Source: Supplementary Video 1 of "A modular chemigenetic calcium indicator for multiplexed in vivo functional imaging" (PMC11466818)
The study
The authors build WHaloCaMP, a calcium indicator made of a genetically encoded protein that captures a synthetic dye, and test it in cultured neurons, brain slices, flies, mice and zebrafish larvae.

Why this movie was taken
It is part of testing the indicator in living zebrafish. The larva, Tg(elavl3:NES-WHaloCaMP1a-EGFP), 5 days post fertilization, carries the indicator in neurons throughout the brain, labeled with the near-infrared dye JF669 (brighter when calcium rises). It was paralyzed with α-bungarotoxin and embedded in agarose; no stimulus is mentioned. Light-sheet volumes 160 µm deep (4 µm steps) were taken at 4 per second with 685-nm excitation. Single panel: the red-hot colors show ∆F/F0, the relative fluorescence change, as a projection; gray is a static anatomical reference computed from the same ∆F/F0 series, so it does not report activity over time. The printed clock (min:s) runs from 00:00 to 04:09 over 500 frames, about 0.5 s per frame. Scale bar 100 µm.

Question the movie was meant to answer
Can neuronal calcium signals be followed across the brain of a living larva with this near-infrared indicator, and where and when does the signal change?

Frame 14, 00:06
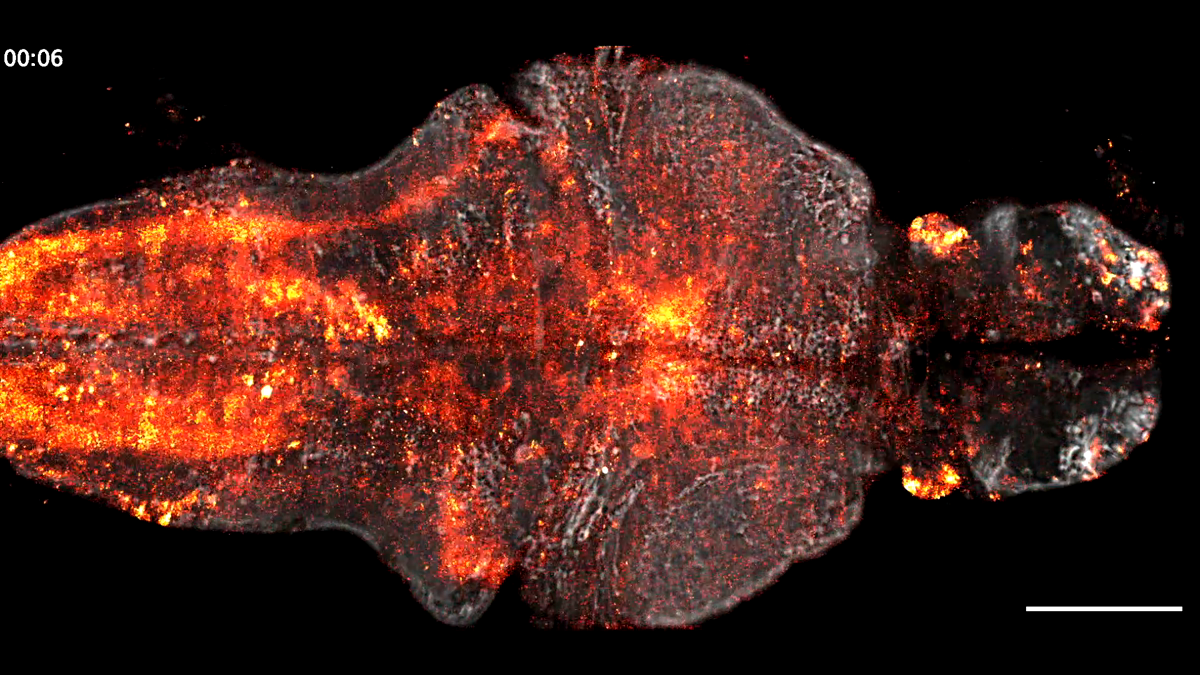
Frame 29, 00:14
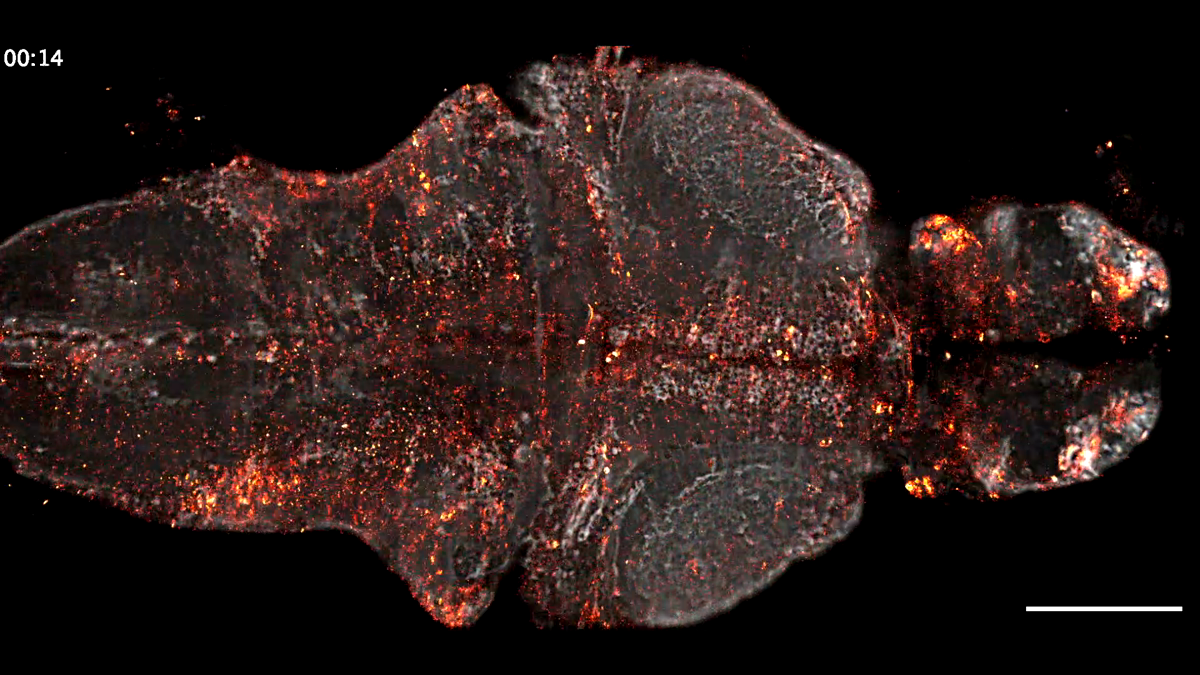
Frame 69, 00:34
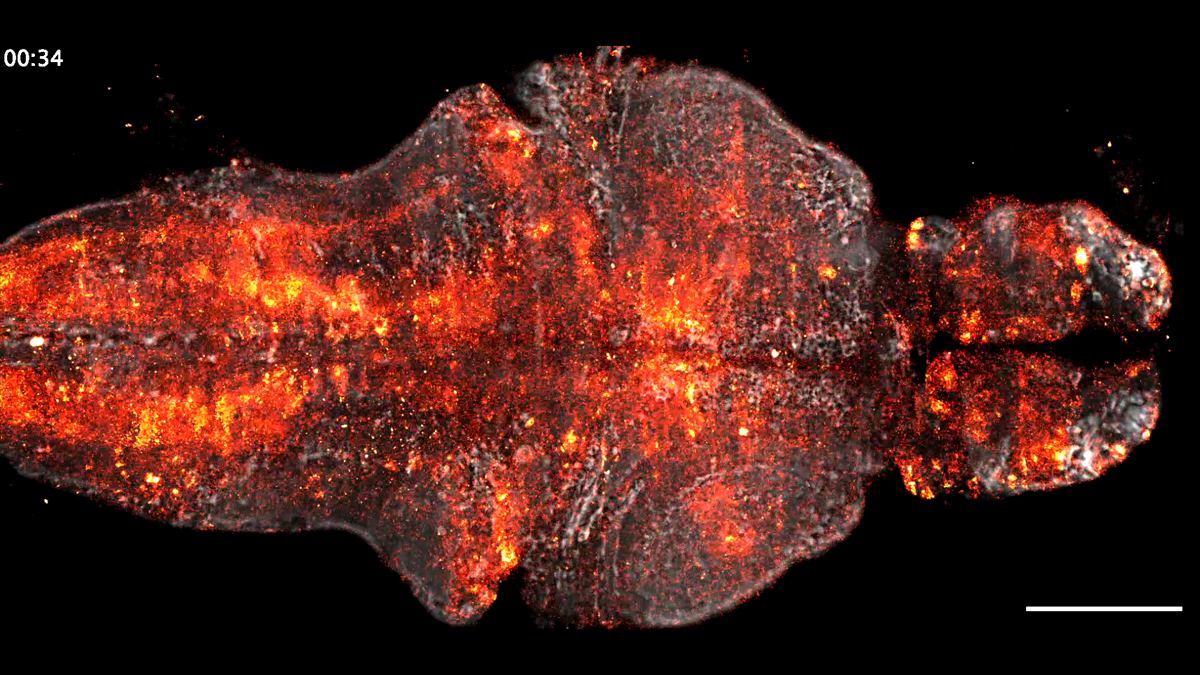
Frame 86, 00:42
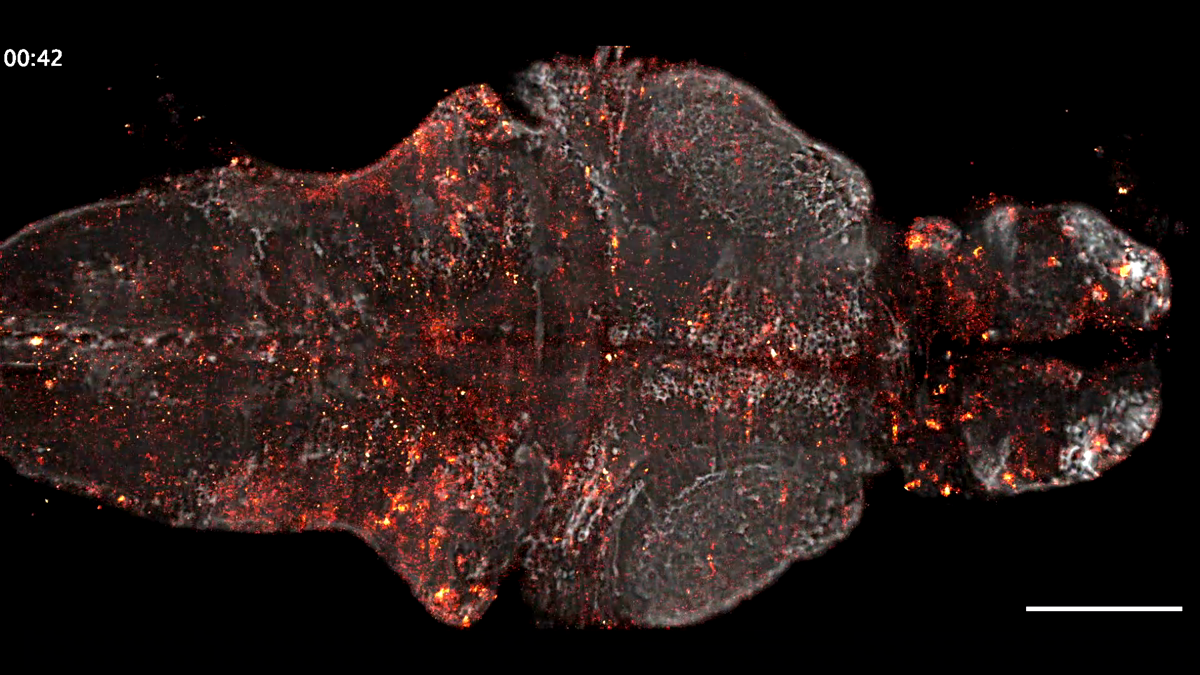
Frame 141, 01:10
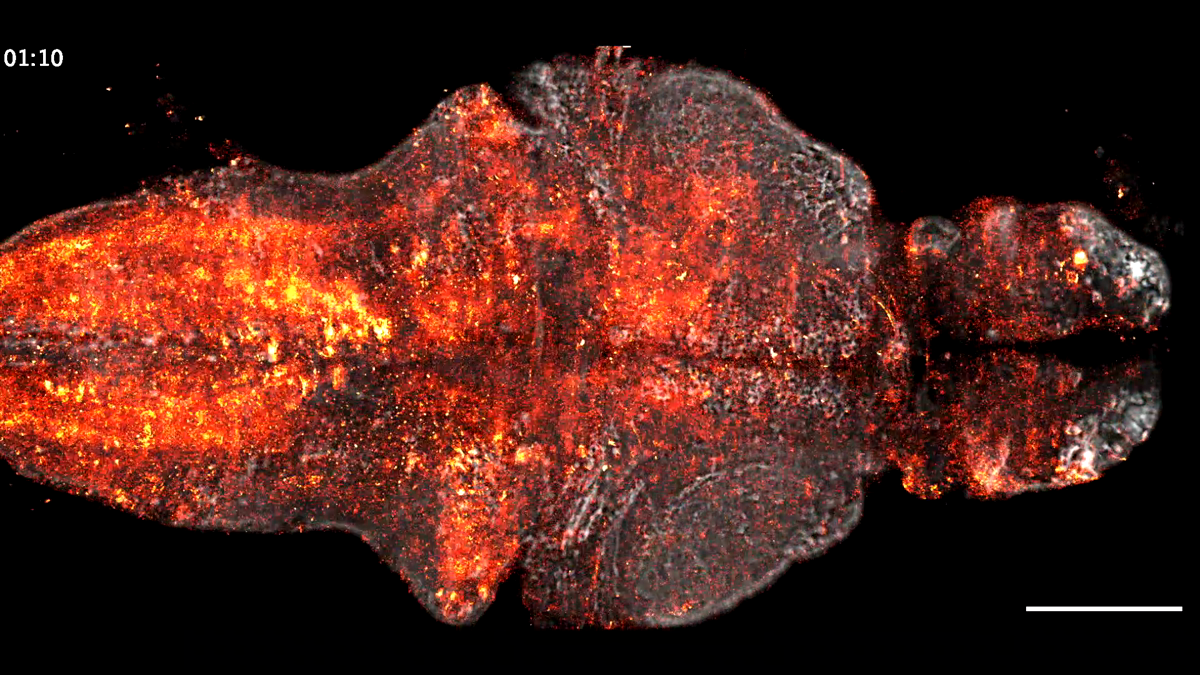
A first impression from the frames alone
The favoured rostral side survives silent gaps, with one clear brief reversal. The frames show the same side's rostral group leading most bursts from 00:06 to 03:28, including after gaps in which its calcium is near baseline (for example 02:39-02:49 and 03:00-03:04). Around 01:50-01:52 a string of opposite-side cells is bright while the usual group is nearly dark, and by 01:53 the usual side leads again. Established knowledge: anterior hindbrain populations that bias larval turns hold a side and then switch. Inference: here the bias may be stored below the calcium threshold, upstream, or as a fixed asymmetry briefly overridden. A body roll during mounting would sample different depths on the two sides and could mimic a bias, but it would not easily produce the reversal.

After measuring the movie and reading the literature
One-sided hindbrain bursting with a brief reversal
In one fish larva, one side of what is probably a known turning-related hindbrain cell group dominated 26 of 28 activations and the other side clearly took over once for about four seconds, but the two sides are not equally visible in this movie and a constant bias explains the order without any hidden memory.

Larval zebrafish have a paired cell group in the front hindbrain, the hindbrain oscillator or anterior rhombencephalic turning region, whose active side biases the next turns (established). The first reader proposed that in this movie the favored side is remembered through silent gaps. The tests that would decide this (depth-resolved traces, remounting, motor recording) cannot be run here, and the one available test came out against it.

What is seen, in one larva: 26 of 28 separate activations belong to the image-top group and 2 to the bottom group. Under criteria identical for both sides the top wins 60 to 65 of 73 bursts, although scaling each side to its own maximum weakens this. After gaps near the display floor, 13 of 14 testable gaps return to the top side; a looser threshold, which also catches the gap before the reversal, gives 15 of 17. From about 1:49 to 1:53 a string of bottom cells stays bright, roughly 17 robust standard deviations above usual, through three small bursts with the top group dark; the top then takes over within a frame. A weaker bottom-only event follows at 2:02-2:03. The top group dominates bursts but does not precede them at half-second sampling.

Memory is not needed. Shuffling the 28 events gives 3.7 switches on average; 4 occurred. Two opposite events give little power, and silence only means below about 9% ∆F/F0.

The sides are not equally sampled. Caudal tracts are equally active (r = 0.95), yet in the lateral band just ahead burst correlation is 0.52-0.80 on top and 0.09-0.18 below. Against a purely optical account, further forward the sides are similar or the bottom is higher, midbrain noise runs the opposite way, and during two reversal bursts the bottom tract box is the brighter one. Roll or optical loss is therefore an inference, and a true individual bias remains possible.

In Video 3, another larva, similar columns give six right and two left events; the negative correlation I first found there depends on global subtraction and is withdrawn. Video 4 is that same larva with 4-AP.

The source paper shows this movie in Extended Data Fig. 9 without a side trace and names the oscillator only in other recordings. The nearest opened paper, Dunn 2016, already describes same-side runs, decay to baseline and switching. What is left is one fish with a strongly one-sided sample: real, modest, and unexplained as to cause.

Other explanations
A. Side stored below the calcium threshold or upstream. For: 13 of 14 testable gaps (threshold 25) or 15 of 17 (threshold 40) return to U. Against: a constant bias predicts the same; event order shows nothing extra; 10 of 73 caudal bursts engage neither side; silence means below about 9% only. The burst-level clustering (62 bursts, 4 switches, P = 0.009) comes mainly from three bursts inside one continuous L activation, when L calcium never fell. Likelihood 0.06.

B. Real fixed lateral bias of this fish, briefly overridden. For: U wins 60-65 of 73 bursts under symmetric criteria, caudal hindbrain near-symmetric; published variability between animals. Against: one fish, no remounting, unequal rostral view; self-scaled indices weaken it. Likelihood as main cause 0.3; can coexist with unequal sampling.

C. Roll or optical asymmetry alone. For: lateral tract and hindbrain noise. Against: two L-only events show that the bottom side is visible and can act while U is dark; a static asymmetry cannot switch; measurements listed above that run the other way. Likelihood as complete explanation 0.1.

D. Motion, repeated frames or display artefact. Against: no repeated frames, local signal about 17 robust SD, bounded cells. Likelihood under 0.03.

E. Cells other than HBO/ARTR (e.g. gaze or premotor cells). No registration or motor record. Likelihood 0.2.

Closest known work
NEAREST: PMC4841782 (Dunn 2016, opened): ARTR in rhombomeres 2-3 of paralyzed larvae; chains of same-side fictive turns, stochastic switching, ipsilateral calcium decaying to baseline over 5-10 s, suggested mutual inhibition; proposes that switches may come when activity has decayed too far to bias turns. Same: medial rostral groups, same-side runs, quiet intervals, occasional switch. Left as new: only that in this one larva one side made 26 of 28 activations in 4 min, with no motor record and unequal view.
PMC10171858 (opened): ARTR in 13 fish with quiet, one-side-high and both-high states and large animal variability. Same: quiet plus one-sided states. Differs: no test of side retention across quiet periods in the passages read.
PMC12803470 (opened): left, right and low balanced hidden states; left-right changes mostly pass through the low state. Differs: many recordings, quantitative.
PMC5608914 (opened): antiphasic HBO, r = -0.43, period about 20 s. Differs: regular alternation.
PMC8685292 (not opened, search result): lasting individual turn bias in light search, maintained by a habenula-rostral PT circuit; behavior, different circuit.
PMC10166860 (not opened): anterior hindbrain heading-direction network; different pattern.

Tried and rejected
Box traces for L: contaminated by diffuse burst signal, so surround-subtracted masks and spatial templates were used. Antiphase of U and L outside the reversal: surround-subtracted partial r = -0.30, template r = -0.04, p = 0.26, neuropil pair partial r = +0.32; not claimed. L at frames 112-125 (faint cells) and 198-206 (different spots): not counted as reversals. U leading the caudal burst in time: no lag. Video 3 antiphase: r = -0.29 with global subtraction, 0.02 without; withdrawn. Video 4: +0.09 with, +0.22 without. NMF of Videos 3 and 4: dominated by slow drift. Gap count with a single low threshold: it skipped the gap before the reversal, so looser thresholds were added. Five literature searches gave no closer report.

